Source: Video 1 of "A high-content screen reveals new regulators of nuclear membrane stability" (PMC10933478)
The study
The authors build a fluorescent reporter for loss of nuclear membrane integrity in cultured human cancer cells, meant for fixed-cell siRNA screening, and compare it with the usual live-cell marker, a fluorescent protein carrying a nuclear localization signal.

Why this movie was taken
It is part of the basic test of the reporter by live imaging. The cells are U2OS RuptR, a human line that stably expresses an shRNA against lamin B1 (LMNB1), used because its nuclei rupture often, plus two reporters. RFP-Cyto is luciferase fused to two red fluorescent proteins (118 kD), with no nuclear import or export signal. GFP-Nuc is GFP with a nuclear localization signal. Panels, left to right: RFP-Cyto (grey), GFP-Nuc (grey), merge (RFP-Cyto magenta, GFP-Nuc cyan). Two cells are followed, one left and one right. Single confocal slices, one every 3 min; printed clock is hh:mm, from 00:00 to 05:00. Scale bar 10 µm.

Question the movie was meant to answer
Where is each reporter in each of the two cells over time, and does its distribution between nucleus and cytoplasm change?

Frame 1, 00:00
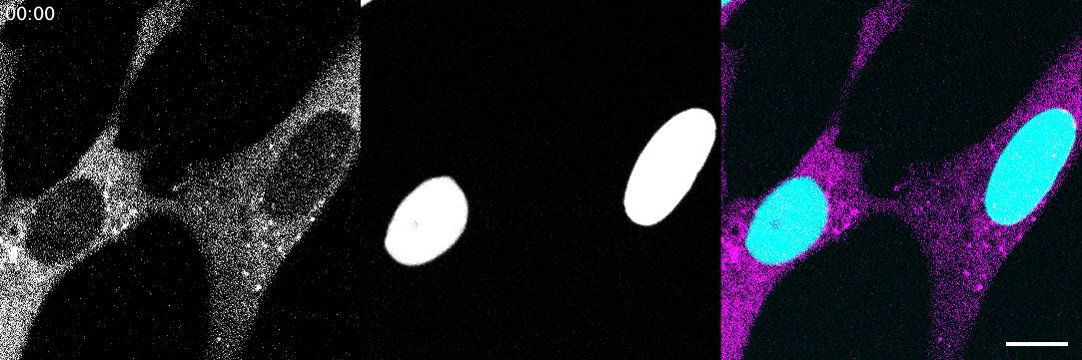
Both cells hold an intact barrier between nucleus and cytoplasm at the start. That barrier is the nuclear envelope: two membranes pierced by pore complexes and backed by a lamin meshwork. Pores slow passive diffusion steeply as proteins get larger, so the 118 kD RFP-Cyto, which has no import or export signal, should stay largely where it is made, in the cytoplasm. GFP-Nuc is small enough to leak out through pores, but importins keep returning it, so its nuclear pool is a steady state that needs both active import and a sealed membrane.

Both nuclei fit this: each is a dim oval in the RFP-Cyto-filled cytoplasm and is packed with GFP-Nuc, with almost none visible outside. GFP-Nuc is displayed at saturation, so a small loss could go unseen. The faint nuclear RFP-Cyto may be slight entry, protein trapped at the last mitosis, or out-of-focus light. The bright RFP-Cyto specks beside the nuclei are probably aggregates or lysosomal protein.

LMNB1 depletion weakens the lamina; in other work, gaps in it are where membrane blebs and tears. A rupture here should let GFP-Nuc spill out and RFP-Cyto enter. After repair, import could reclaim GFP-Nuc, while RFP-Cyto, with no export signal, might remain trapped. Neither nucleus shows an obvious bleb in this slice.

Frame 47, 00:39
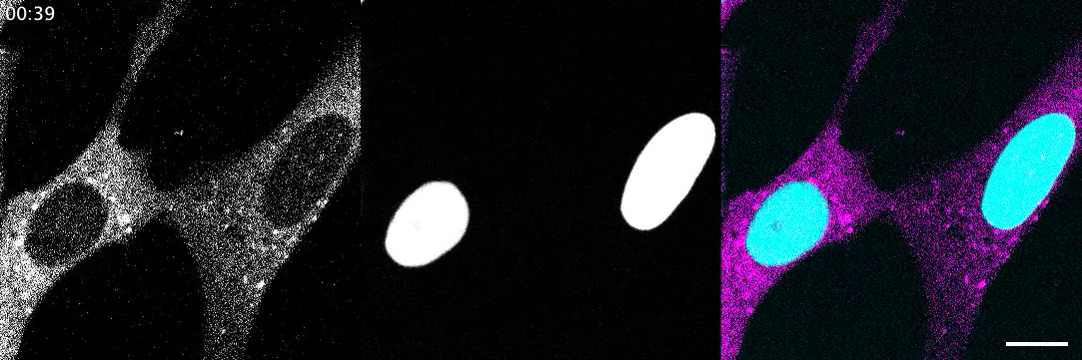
Both nuclear envelopes stay sealed through these 39 minutes. RFP-Cyto remains cytoplasmic and GFP-Nuc nuclear in each cell, with no sampled time showing spillage or entry. A tear opened and resealed between the sampled times can't be excluded, but it should have left RFP-Cyto behind in the nucleus, and no such residue appears. LMNB1 depletion therefore makes rupture more likely without keeping the barrier open; failure probably needs a local weak spot to meet enough mechanical load.

The faint nuclear RFP-Cyto does not build up, which argues against appreciable ongoing entry and leaves slow exchange, old trapped protein or out-of-focus light as explanations. The left nucleus loses a slight corner and looks rounder, perhaps from small changes in cytoskeletal force or in the plane sampled.

The RFP-Cyto specks do rearrange around the left nucleus, some now lying along its rim. They stay outside it, so this fits moving vesicles or aggregates rather than leakage.

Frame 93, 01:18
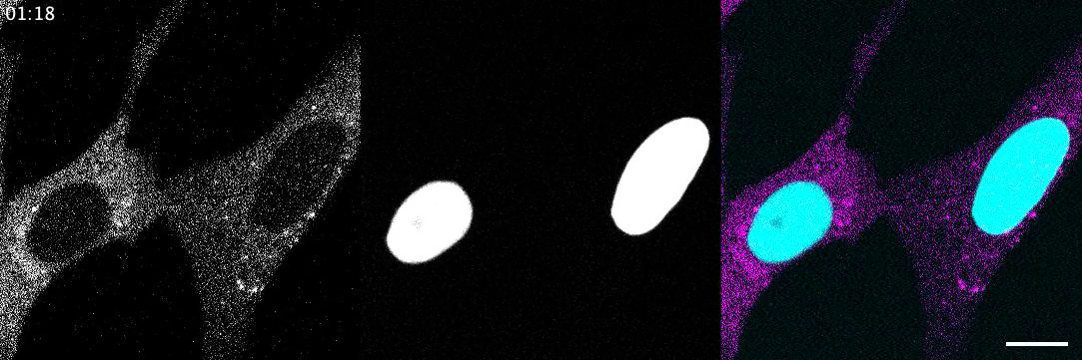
Both nuclear envelopes still hold at 01:18: GFP-Nuc stays nuclear, and the nuclei remain dim in RFP-Cyto. Cytoplasmic RFP-Cyto fades gradually in both cells, by roughly a fifth to a third since the start, beneath a frame-to-frame flicker that both cells share. Photobleaching is the likeliest cause, with some focus drift possible. The nuclei fade at least as much as the cytoplasm around them, so RFP-Cyto is not moving inward; this argues against a slow leak, and is what old nuclear protein or changing out-of-focus light would give.

The left nucleus keeps one small patch poor in GFP-Nuc, present from the start. It is probably a nucleolus, whose dense RNA and protein partly exclude GFP. A tear would instead put GFP-Nuc into the cytoplasm, and none is visible there.

The right nucleus shifts about 1.5 µm toward its cell's middle without blebbing, probably moved by cytoskeletal forces or cell movement, and its outline widens slightly. Its envelope tolerates this despite LMNB1 depletion. A faint GFP-positive body seen at 00:51 and 00:57 lies outside the cells, so it is probably floating material rather than spilled GFP-Nuc.

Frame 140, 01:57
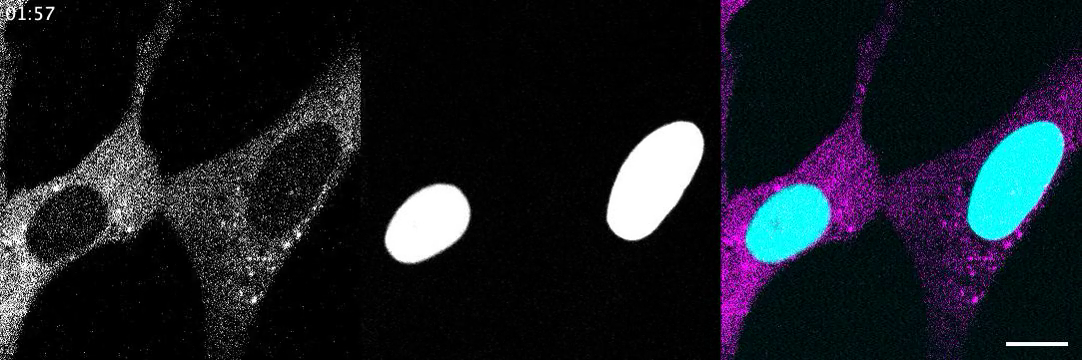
Both nuclear envelopes are still sealed nearly two hours in: GFP-Nuc stays nuclear with no visible spill, and neither nucleus gains RFP-Cyto. The nucleus-to-cytoplasm ratio of RFP-Cyto holds steady in both cells through this interval. The left cell looks brighter in RFP-Cyto at 01:57, but the right cell brightens at the same moment, so this is imaging flicker shared by both cells rather than a biological change. The left cell's ragged edge facing its neighbour smooths and draws in, as a retracting margin would.

The right nucleus is slowly changing shape. Its outline keeps its length of about 22 µm but widens from 9.9 µm at the start to 10.9 µm, so its area in the slice is about 12% larger. The left nucleus shrinks slightly over the same time, so this is not a field-wide focus effect. Flattening of the right nucleus, perhaps under actin tension, would stretch its lamin B1-poor envelope; swelling or a tilt in the slice could look similar.

That nucleus also drifts about another micrometre toward its cell's middle without blebbing. RFP-Cyto specks beside it disperse from a cluster through the cytoplasm, as expected for mobile vesicles or aggregates.

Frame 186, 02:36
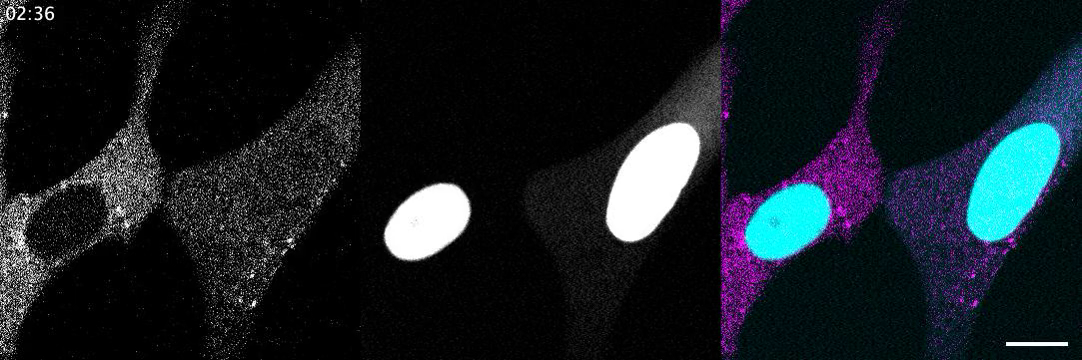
The right cell's nuclear envelope ruptures between 02:24 and 02:27. At 02:27 GFP-Nuc is in the cytoplasm only beyond the nuclear pole facing away from the neighbour; by 02:30 it has reached the whole visible cell body. The tear is therefore probably at or near that pole, though no bleb or hole is visible in this slice. At 02:36 GFP-Nuc beyond the pole is about four times its level elsewhere, whereas RFP-Cyto is only about 1.2 times, so cell thickness cannot explain the excess. Free GFP should even out within seconds to minutes, so the leak probably continues.

RFP-Cyto moves the opposite way. The nucleus begins to fill at 02:27, holds about two-thirds of the cytoplasmic level at 02:30 and about three-quarters at 02:36. Entry of a 118 kD protein points to a real opening rather than failed import, which alone would release only GFP-Nuc.

The nucleus keeps its oval outline, unlike in mitotic breakdown. Its widening stops and its area falls about 2%, perhaps from lost pressure or a dimmer edge, though saturation hides its GFP-Nuc loss. The left nucleus stays sealed, so this is specific to one cell.

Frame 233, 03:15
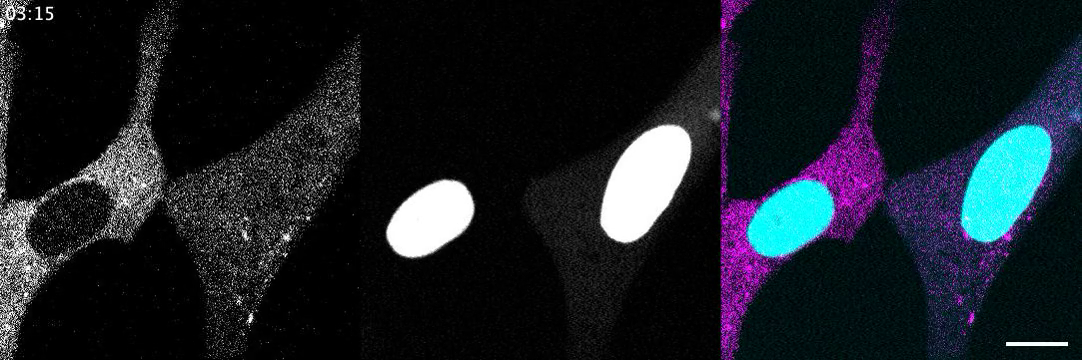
The right cell's envelope stays open until about 03:06. GFP-Nuc beyond the pole of first escape holds a plateau, while elsewhere in the cell body it nearly doubles until about 03:00. GFP-Nuc thus stays more than twice as concentrated beyond that pole, where RFP-Cyto is almost even, so local thickness cannot account for it. Continued leakage there, partly balanced by importin-driven return, fits best.

From 03:06 cytoplasmic GFP-Nuc falls quickly: by 03:15 it has lost nearly half beyond the pole and over a third elsewhere. RFP-Cyto in the same cytoplasm does not fall with it, so focus is an unlikely cause. Repair has probably begun, with import outpacing a shrinking leak. In other work, BAF and ESCRT-III act at such tears (PMC9617480), but neither is labelled here.

RFP-Cyto rises in the right nucleus to nearly nine-tenths of the surrounding cytoplasm by about 03:00, almost erasing the nuclear shadow. With no export signal, it should largely stay even after repair. The left nucleus still excludes it.

A small, faint GFP-positive body appears beyond the leaking pole at 03:15; it could be nuclear material or floating debris.

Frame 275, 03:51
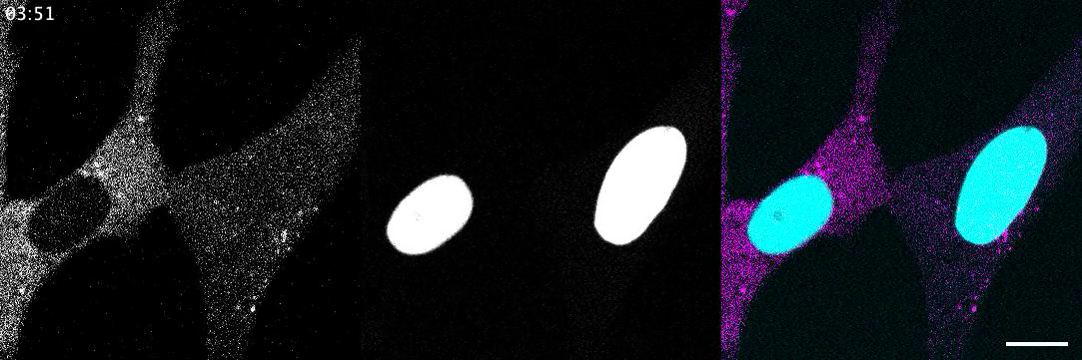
The right cell's envelope largely reseals, letting importins return GFP-Nuc to the nucleus, but it seems to reopen briefly. Beyond the leaking pole, GFP-Nuc falls to about an eighth of its plateau by 03:21, then nearly doubles from 03:24 to 03:27 and halves again by 03:30. It also rises in the rest of that cell, while RFP-Cyto there and the surroundings of both cells change little, so focus is a poor explanation and a short renewed leak fits best. A smaller rise follows at 03:39. By 03:51 about a tenth of the plateau remains. Saturation hides the matching nuclear gain.

RFP-Cyto remains in the right nucleus at about four-fifths of the surrounding cytoplasmic level, slightly below its peak. Too large to diffuse out readily and without an export signal, it still records the rupture. The left nucleus still excludes it.

A small GFP-poor notch appears at the pole of first escape from 03:18. It is lost at 03:24 and 03:27, around the renewed leak, and returns at 03:30. It may mark the healing site, perhaps condensed chromatin or an infolding, but this is a guess.

Similar GFP-positive bodies now appear outside the cells, so the one at 03:15 was probably floating debris.

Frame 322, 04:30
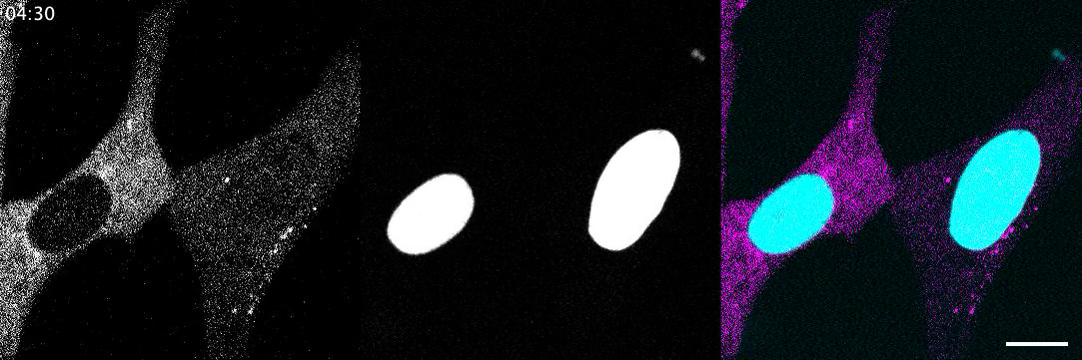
The right cell's repair mostly holds, but the envelope probably leaks again for a few minutes at a time. GFP-Nuc beyond the same pole rises about twofold at 04:03 to 04:06 and about fourfold at 04:18 to 04:21, reaching about a tenth of the main rupture's plateau, and falls back within about 3 min each time. The haze is confined to that cell's cytoplasm, and neither the space outside nor the left cell shows it, so small reopenings near the original tear fit best. In another cell of this study, a GFP-Nuc spill lasting about one time point is scored as a small rupture. Importins clear each spill, leaving the cytoplasm close to background by 04:30.

RFP-Cyto remains in the right nucleus at about three-quarters of its cytoplasmic level, far more than in the left nucleus. The faint shadow that has returned since about 03:00 could come from new RFP-Cyto made outside a mostly sealed envelope, or from slow exit.

The GFP-poor notch is recurrent until 04:15, then faint or absent. The right nucleus moves about 1.3 µm toward its neighbour and widens again, so the leaks could reflect renewed strain on a weak repair; nothing here measures force.

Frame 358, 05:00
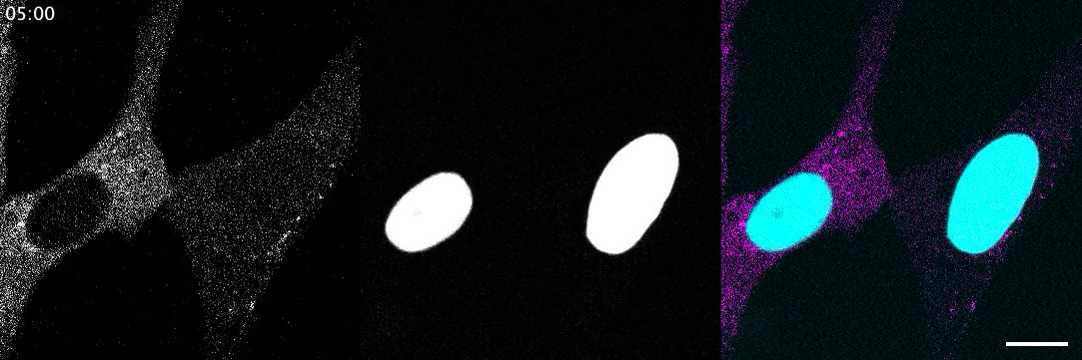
The right cell ends with its barrier essentially restored: GFP-Nuc is nuclear, and its cytoplasm is close to background. One more small spill appears beyond the same pole at 04:45, several times the level just before but only about a twentieth of the main rupture's plateau, and it decays over the next 3 to 6 min. The repaired pole therefore probably still opens briefly, and importins restore the gradient each time.

RFP-Cyto still lies in that nucleus at about three-quarters of the surrounding cytoplasmic level, over two and a half hours after the rupture. The sealed left nucleus holds only about 0.15 of its cytoplasmic level. GFP-Nuc thus reports whether the envelope is open now, whereas RFP-Cyto records that it once opened, which is useful for fixed cells.

The nuclear shadow does not deepen further, so there is no sign of rapid exit, though dim signal limits this. RFP-Cyto fades in both cells, probably from bleaching or focus rather than transport.

The polar notch is no longer visible. The left nucleus, never visibly ruptured, still excludes RFP-Cyto and again shows its nucleolus-like patch.

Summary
A sealed nuclear envelope and importins together keep GFP-Nuc in the nucleus, while pores largely exclude the 118 kD RFP-Cyto. Both nuclei hold this barrier for over two hours despite LMNB1 depletion, although the right nucleus slowly widens. Between 02:24 and 02:27 the right nucleus ruptures: GFP-Nuc enters its cytoplasm, first beyond the pole facing away from the neighbour, and reaches the whole cell body by 02:30. RFP-Cyto in the nucleus reaches about two-thirds of the cytoplasmic level by 02:30 and nearly nine-tenths by 03:00, so the opening admits large proteins.

The main leak lasts until about 03:06. Cytoplasmic GFP-Nuc then falls, approaching background by 04:30. Brief, mostly shrinking rises beyond the same pole, clearest at 03:27, 04:18 to 04:21 and 04:45, suggest that the repair reopens several times. Resealing followed by import fits, although the repair itself is unlabelled. RFP-Cyto, with no export signal and too large to leave readily, remains in the right nucleus to 05:00. The left nucleus shows no rupture throughout, so lamina weakening alone does not set when an envelope fails.

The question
The movie answers this clearly for where the reporters are, and partly for how much moves. In the left cell, RFP-Cyto stays cytoplasmic and GFP-Nuc nuclear throughout (00:00 to 05:00). The right cell starts the same way (00:00, 01:18). By 02:36, GFP-Nuc is also in its cytoplasm and RFP-Cyto in its nucleus is at about three-quarters of the cytoplasmic level. By 03:51, GFP-Nuc is again almost entirely nuclear, with small spills afterwards, whereas RFP-Cyto remains in both compartments, still at about three-quarters at 05:00. Saturated nuclear GFP-Nuc hides the loss and regain, RFP-Cyto is noisy and dims, and only one cell ruptures.

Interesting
1. The right nucleus widens from 9.9 to 11.0 µm, gaining about 13% in slice area, before it ruptures. Its area then falls about 5% by 03:18 and recovers by 05:00 as GFP-Nuc returns. Flattening could stretch a weak envelope, and rupture could release pressure, but a tilt in the slice or an edge dimmed by GFP-Nuc loss could contribute. The nucleus also travels about 7 µm overall, yet almost stops for the half hour before rupture, so pulling is not an obvious trigger. Three-dimensional imaging with actomyosin or LINC disruption would test this.

2. The small later spills all start at the pole that first leaked, as if the repair were a weak point. In other work, nuclear blebs go through multiple ruptures (PMC13761373), though no bleb is seen here. A GFP-poor notch there tends to be unclear during these spills, which may be a focus effect. Labelled lamin A, BAF and cGAS would show whether one site reopens.

3. GFP-Nuc stays more than twice as concentrated beyond that pole for over half an hour, while RFP-Cyto is nearly even there, so thickness does not explain it. Continued local leakage is plausible, with the nucleus perhaps slowing spread past it. Photobleaching that region with unsaturated GFP-Nuc would measure the leak.

